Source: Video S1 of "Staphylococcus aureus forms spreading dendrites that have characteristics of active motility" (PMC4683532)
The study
S. aureus is historically regarded as non-motile, yet its colonies can spread over soft agar. The authors spot culture onto modified motility plates (about 0.34% agar, with glucose) and use microscopy to study how cells move as the colony expands.

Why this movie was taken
It is part of a time-lapse series following the colony at different ages; this one is from an early stage, about 5 h of growth. The strain should be wild-type Newman, used for all the later experiments. It is a single-panel, greyscale light-microscope view with no fluorescent marker. Plates were held at about 35 °C on a stabilised microscope table and viewed with a ×100 objective (as stated). One frame was captured per second and playback was sped up, so that 32 s of video equals 30 min of real time; the real interval between frames of this file is unsure. No clock or scale bar is visible in the first and last frames. The position of the main colony relative to the field is not stated.

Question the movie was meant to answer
Do the cells move at this stage and, if so, how does the movement of different cells in the field compare in direction and speed?

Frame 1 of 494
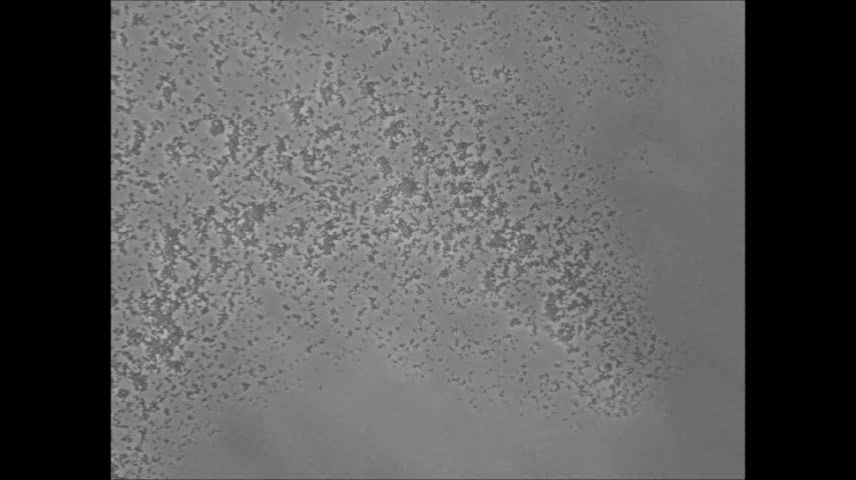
These are *Staphylococcus aureus* cells, cocci without flagella, growing on wet soft agar, and the film asks whether they move as the colony spreads. The cocci divide in successive perpendicular planes and daughters often stay attached, which is how the species comes to form grape-like clusters. Other work links its spreading to phenol-soluble modulins, surfactant peptides under agr quorum-sensing control that wet the surface. Growth pressure, liquid flow in the surface film, Brownian jostling and some active process could each displace cells. They predict different patterns: outward pushing from crowded zones, shared drift of neighbours, random jitter, or groups travelling independently of those beside them.

At about 5 h the population is still loosely packed. Single cells, pairs and small clumps, seen by their own optical contrast, are scattered with bare gaps between them, and denser aggregates form an irregular arching band. The cells thin out towards cell-free agar, with one lobe of cocci projecting into it, so this is probably an edge of the growing population, though the main colony's position is unknown. With so much open space, pressure from tightly packed neighbours is unlikely to act across the whole field. One still frame cannot show movement; the lobe may be advancing or simply where cells settled or grew.

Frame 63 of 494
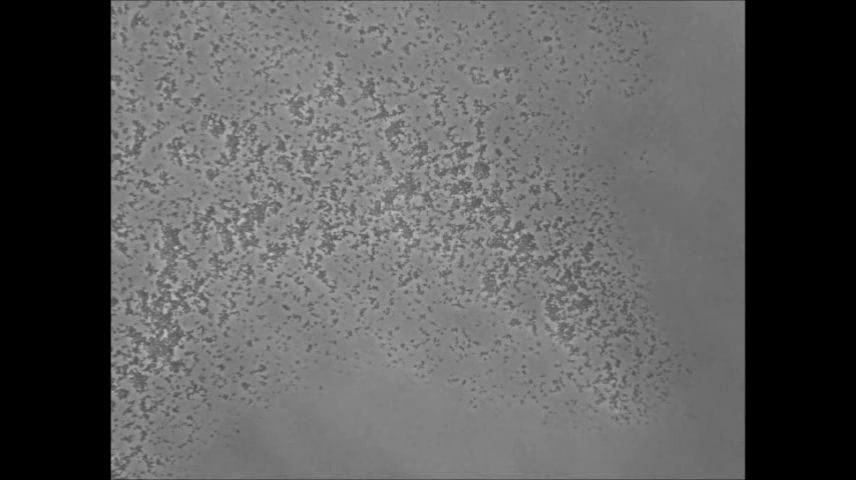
Some cocci are drifting together in one direction, past others that stay fixed. Single cells, pairs and small groups travel from the limb of the arch away from the lobe, across the arch and the sparse bay inside it, toward the lobe. Of about 300 that could be followed, nearly all head this way, and none heads back. Their speeds are alike, so a free cell covers seven or eight cell widths in this interval. Most large aggregates do not shift at all, so the drift is real movement and not the plate sliding. At any moment only about a tenth of the cells are under way.

A shared heading and speed is what a moving liquid film would give, and growth pressure or random jitter would not. In other work, S. aureus on agar also moved in one general direction at one speed and was judged to be floating in flowing water (PMC4850448). The fixed cells are probably stuck to the agar or to each other. A broken file on the bay side of the arch fills its gaps, probably with arriving cells, and the lobe's tip gains about four cell widths. The interval probably lasts only one or two minutes, too short for division to matter.

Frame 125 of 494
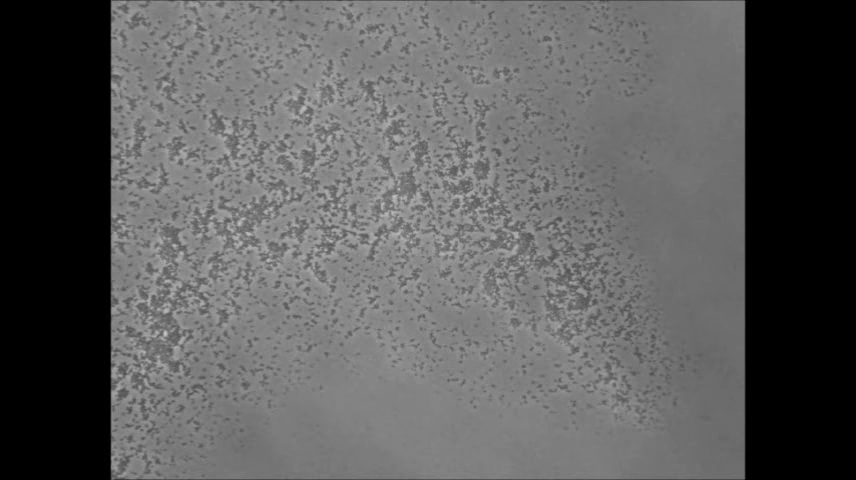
The one-way drift continues at the same speed, and it carries single cocci and small groups alike. Groups several times the area of one cell move about as fast as singles, and they share one heading. Cells pushing themselves along would be expected to differ more, so passive carriage by the liquid film is the simpler reading, although a still film with active cells is not strictly excluded.

Aggregates change because the passing stream meets fixed cells. In the limb away from the lobe, one compact clump is drawn out into looser groups while the clumps beside it do not move. Opposite changes side by side therefore do not need opposing currents: one site can lose cells to the stream while the next one catches them. The file on the bay side of the arch holds its place as free cells pass it, so its cells are anchored for now. The lobe's tip gains only about one cell width, far less than a free cell travels in the same time. Cells reaching the edge must therefore be slowed or stopped there.

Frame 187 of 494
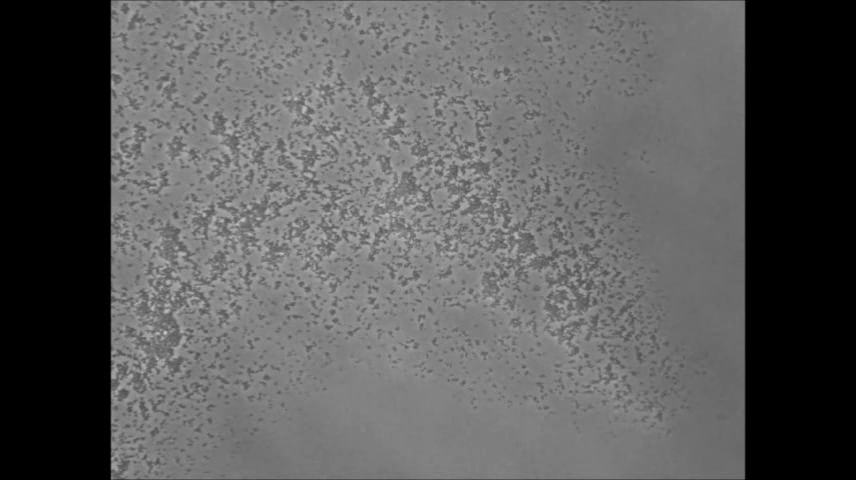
The stream now takes cells from a group that had been anchored. The file on the bay side of the arch lets go at its outer end: part of it starts moving downstream at the common drift speed, and small groups appear as a loose arc on the side facing the lobe. The file was therefore a temporary holding place for cells, not a growing projection. Attachment can fail within a minute or two, and cells that come free at once take up the same heading as the rest.

Elsewhere the pattern is unchanged. Drifting cocci thread between large aggregates that do not move, and some end their run against them. In the lobe, the aggregate that had looked tightly packed opens around a small cell-free gap, and the tip gains about two cell widths. Surfactant peptides could weaken the hold of cells on the agar or on one another, but the film does not test this. Division cannot explain cells leaving a file all in one direction.

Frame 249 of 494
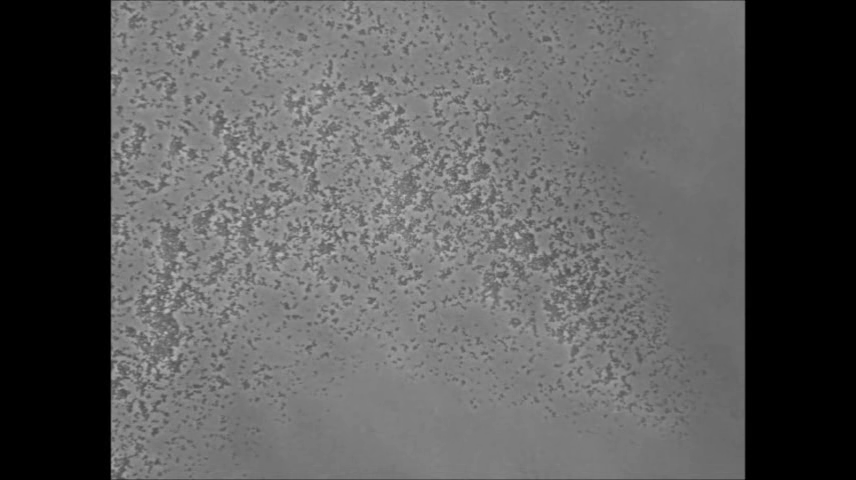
The drifting cocci keep their common heading and speed while they build and fill groups along the way. In the limb away from the lobe, cells beneath one persistent clump form a short column, probably as passing cells lodge against ones already fixed there. In the lobe, the small gap in the aggregate closes as cells drift in from the upstream side. The large clumps close by still do not move.

The stream is also colonizing bare agar in two places. Cocci leaving the foot of the limb away from the lobe have spread into the empty floor of the bay, and their leading cells gain about eleven cell widths in this interval. At the lobe's tip the edge gains four or five. The paths bend with the arch, rising slightly toward its crown and then descending along the other limb into the lobe. Few drifting cells enter the sparse patch beyond the crown, where cells sit still and the edge does not advance. The liquid therefore probably moves along a preferred course and does not spread evenly outward.

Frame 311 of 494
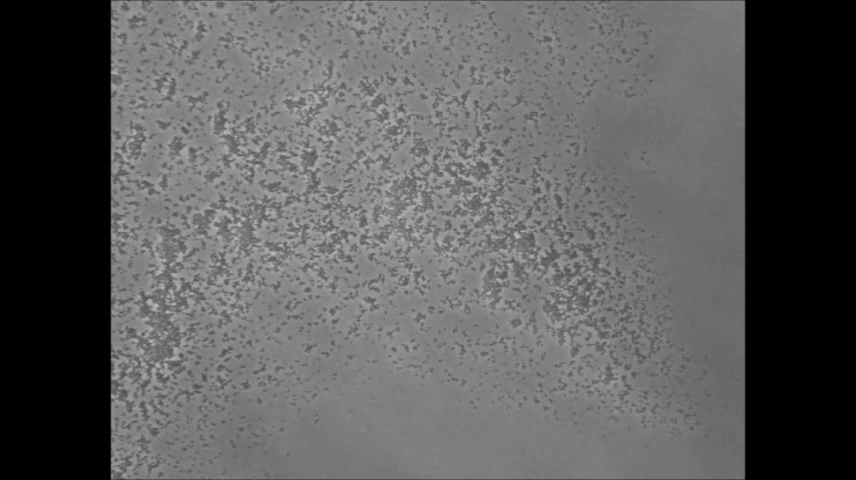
Drifting cocci are collecting on fixed groups in the limb away from the lobe, while the stream itself is unchanged in heading and speed. An open ring of cells there closes into a compact patch, and the short column becomes denser. The agar beside the column looks barer, which fits cells lodging as they pass. The bigger clumps do not shift. The image also sharpens slightly during the film, which could exaggerate how compact some groups look.

The cells do not need to attract one another over a distance to gather: a steady supply from upstream, and contact with anchored cells, would be enough. Capillary pull between close neighbours in a thin film may still help them stay. At the edge, the lobe's flank gains about two cell widths but its tip hardly advances, although free cells cross seven or eight widths in the same time. The tip is probably held for now where the film ends. Beyond the crown the edge stays put. With drift present in one place and absent in the other, uniform growth is not what spreads this population.

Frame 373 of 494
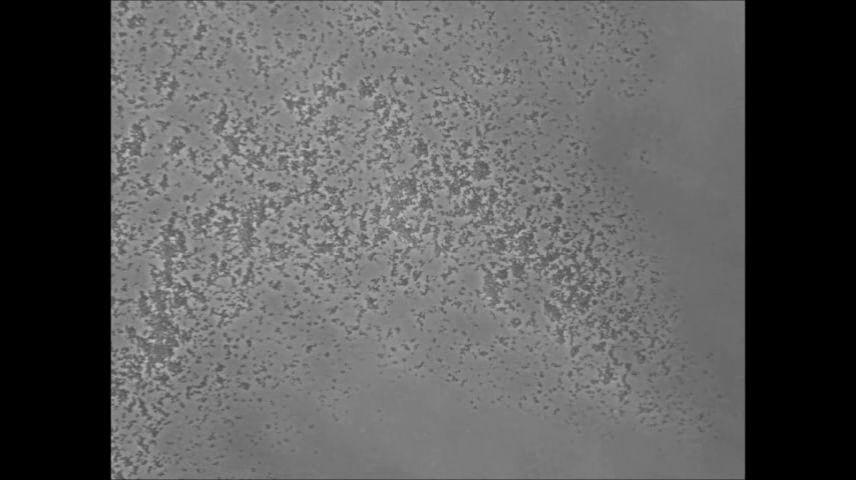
The current pulls down one of the groups it had just helped to build. The short column in the limb away from the lobe first holds, then its upper part leans downstream, breaks into small groups and leaves along the common heading. Cells at its foot stay, and others line up with them into a thin strand that reaches back to the aggregates below. Above the crown, a group that had held its place since the start of the film also comes loose and joins the drift. The bigger clumps beside the column still do not move.

Losses in the downstream direction show that attachment is reversible and that the liquid sets where freed cells go. Lasting adhesion on first contact is unlikely for these small groups, whereas the large clumps resist the same stream, perhaps because more of their cells hold the agar. In the lobe, tip and flank each gain about two cell widths while the edge beyond the crown stays put. Division could not disperse a column this way.

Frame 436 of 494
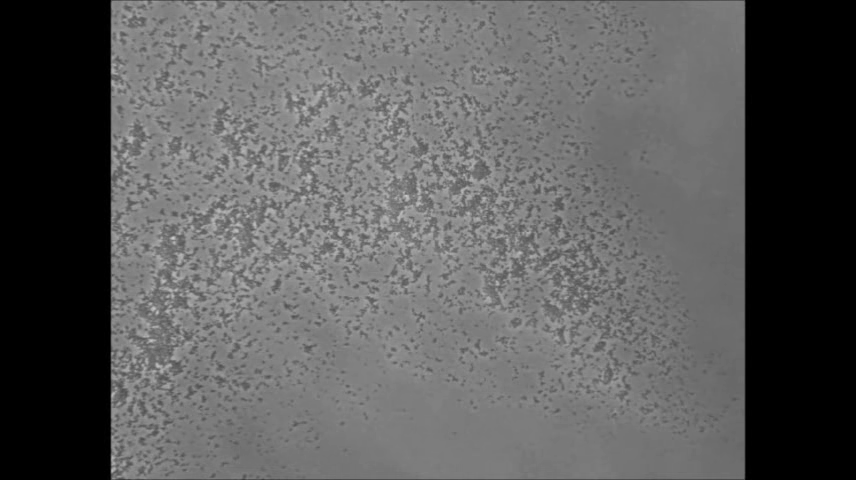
Cells continue to arrive on the one-way drift, lodge and leave again. In the limb away from the lobe the linking strand thins and breaks up. Near its upper end, cells that have drifted in from upstream stop against fixed ones and build a short upright group. The group that came loose above the crown keeps moving with the stream. Heading and speed across the field are as before, so cells are being swapped between a moving population and an anchored one.

The bay inside the arch is filling from its upstream side. Sparse cocci from the foot of the limb away from the lobe push on over its bare floor, and the leading ones gain about eleven cell widths. At the lobe the tip gains about four widths and the flank about two. Individual cells and small groups do cross long stretches, some of them more than 30 cell widths in a single run, but they travel with the stream and not independently of it. This favours carriage by flowing liquid over an active process, though killed cells or beads would be needed to prove it.

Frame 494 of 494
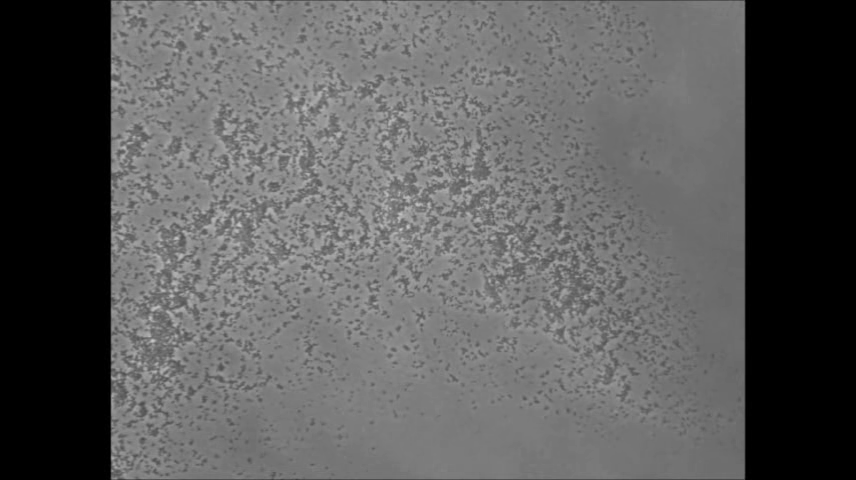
The shared drift persists to the end, with no sign of slowing, and the same sites catch cells again. In the limb away from the lobe, the upright group lengthens into a column, and a diagonal strand again joins its foot to the aggregates below, close to where the earlier link broke. A few cells at that foot have stayed fixed throughout, so they probably act as the anchor on which passing cells collect. Near the crown, a short spur grows above one persistent clump.

The leading cells in the bay gain another nine cell widths or so, and the lobe's tip about three. Overall the cocci fall into two states. Mobile singles and small groups move in the same direction at about the same speed, while large clumps and the cells beyond the crown stay where they are. Cells pass between the states by lodging and coming loose. This is the pattern expected of passive carriage on a flowing, surfactant-wetted film with patchy adhesion. Neither the liquid nor the surfactant is seen directly, and division adds little in so short a time.

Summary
S. aureus* has no flagella, and here its cocci appear to be carried by a thin liquid film. Throughout the film, single cells and small groups drift one way, from the limb of the arch away from the lobe, across the arch and the bay inside it, to the lobe. They thread between larger clumps that stay fixed. About a tenth of the cells are moving at any moment. Cells lodge on fixed groups and later come loose: a file on the bay side of the arch held until about frame 150 and then lost its outer end downstream. A column formed by frame 249, partly drifted away by frame 373, and a similar column and strand stood at the same place at the end. Sparse cells also advanced about 40 cell widths over the bare floor of the bay. The lobe's tip advanced about 20 widths and its flank about 10, while the edge beyond the crown did not move. The clip probably covers about 7 to 15 min, not 30: it holds some 416 distinct images, which is 7 min at one per second, and 494 frames at an assumed 30 frames per second would be about 15 min at the stated playback ratio.

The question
The cells do move at this stage, and those that move agree in direction and speed. Of roughly 2,400 tracked paths (one cell may give several), nearly all lie within 45 degrees of one heading and none runs back. The typical speed is about 0.12 cell widths per frame, with half of the paths within about 20% of it, and it does not change over the film. Groups move about as fast as single cells. The main difference is between drifting and anchored cells. The paths bend slightly with the arch, and almost none enters the sparse patch beyond the crown. This matches passive drift on flowing liquid, as described for S. aureus on agar in other work (PMC4850448). No compact comet-like group travels here, unlike in the paper's companion movie of comets at 5 to 8 h. Absolute speeds need a scale and sure timing, and neither the liquid nor the surfactant is seen directly, so active movement is unlikely but not excluded. Playing the frames in sequence shows the drift; widely spaced stills hide it.

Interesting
First, drifting and anchored cells lie side by side, and cells switch between the two states. Floating cells may pass above ones that grip the agar, or adhesion may vary from cell to cell. I am confident of the two states but not of the cause. Imaging in depth, tracer beads, killed cells and adhesin mutants would test it; surface adhesins are known to oppose colony spreading (PMC3436756).

Second, a column and strand form, disperse and re-form at nearly the same place in the limb away from the lobe (frames 249–494). A few cells that stay fixed there may act as an anchor, or the film may be thinner. I am fairly sure of the recurrence, but it is one site. Repeat filming with film-thickness imaging would test it.

Third, the lobe's tip advances at only about a third of the speed of the free cells, and the edge beyond the crown does not advance at all. The spreading edge of the liquid may limit the first, and a current that bypasses that patch may explain the second. I am confident of the contrast, but the cause is a guess. Mapping the wet front, adding surfactant, and comparing phenol-soluble modulin mutants would test it.

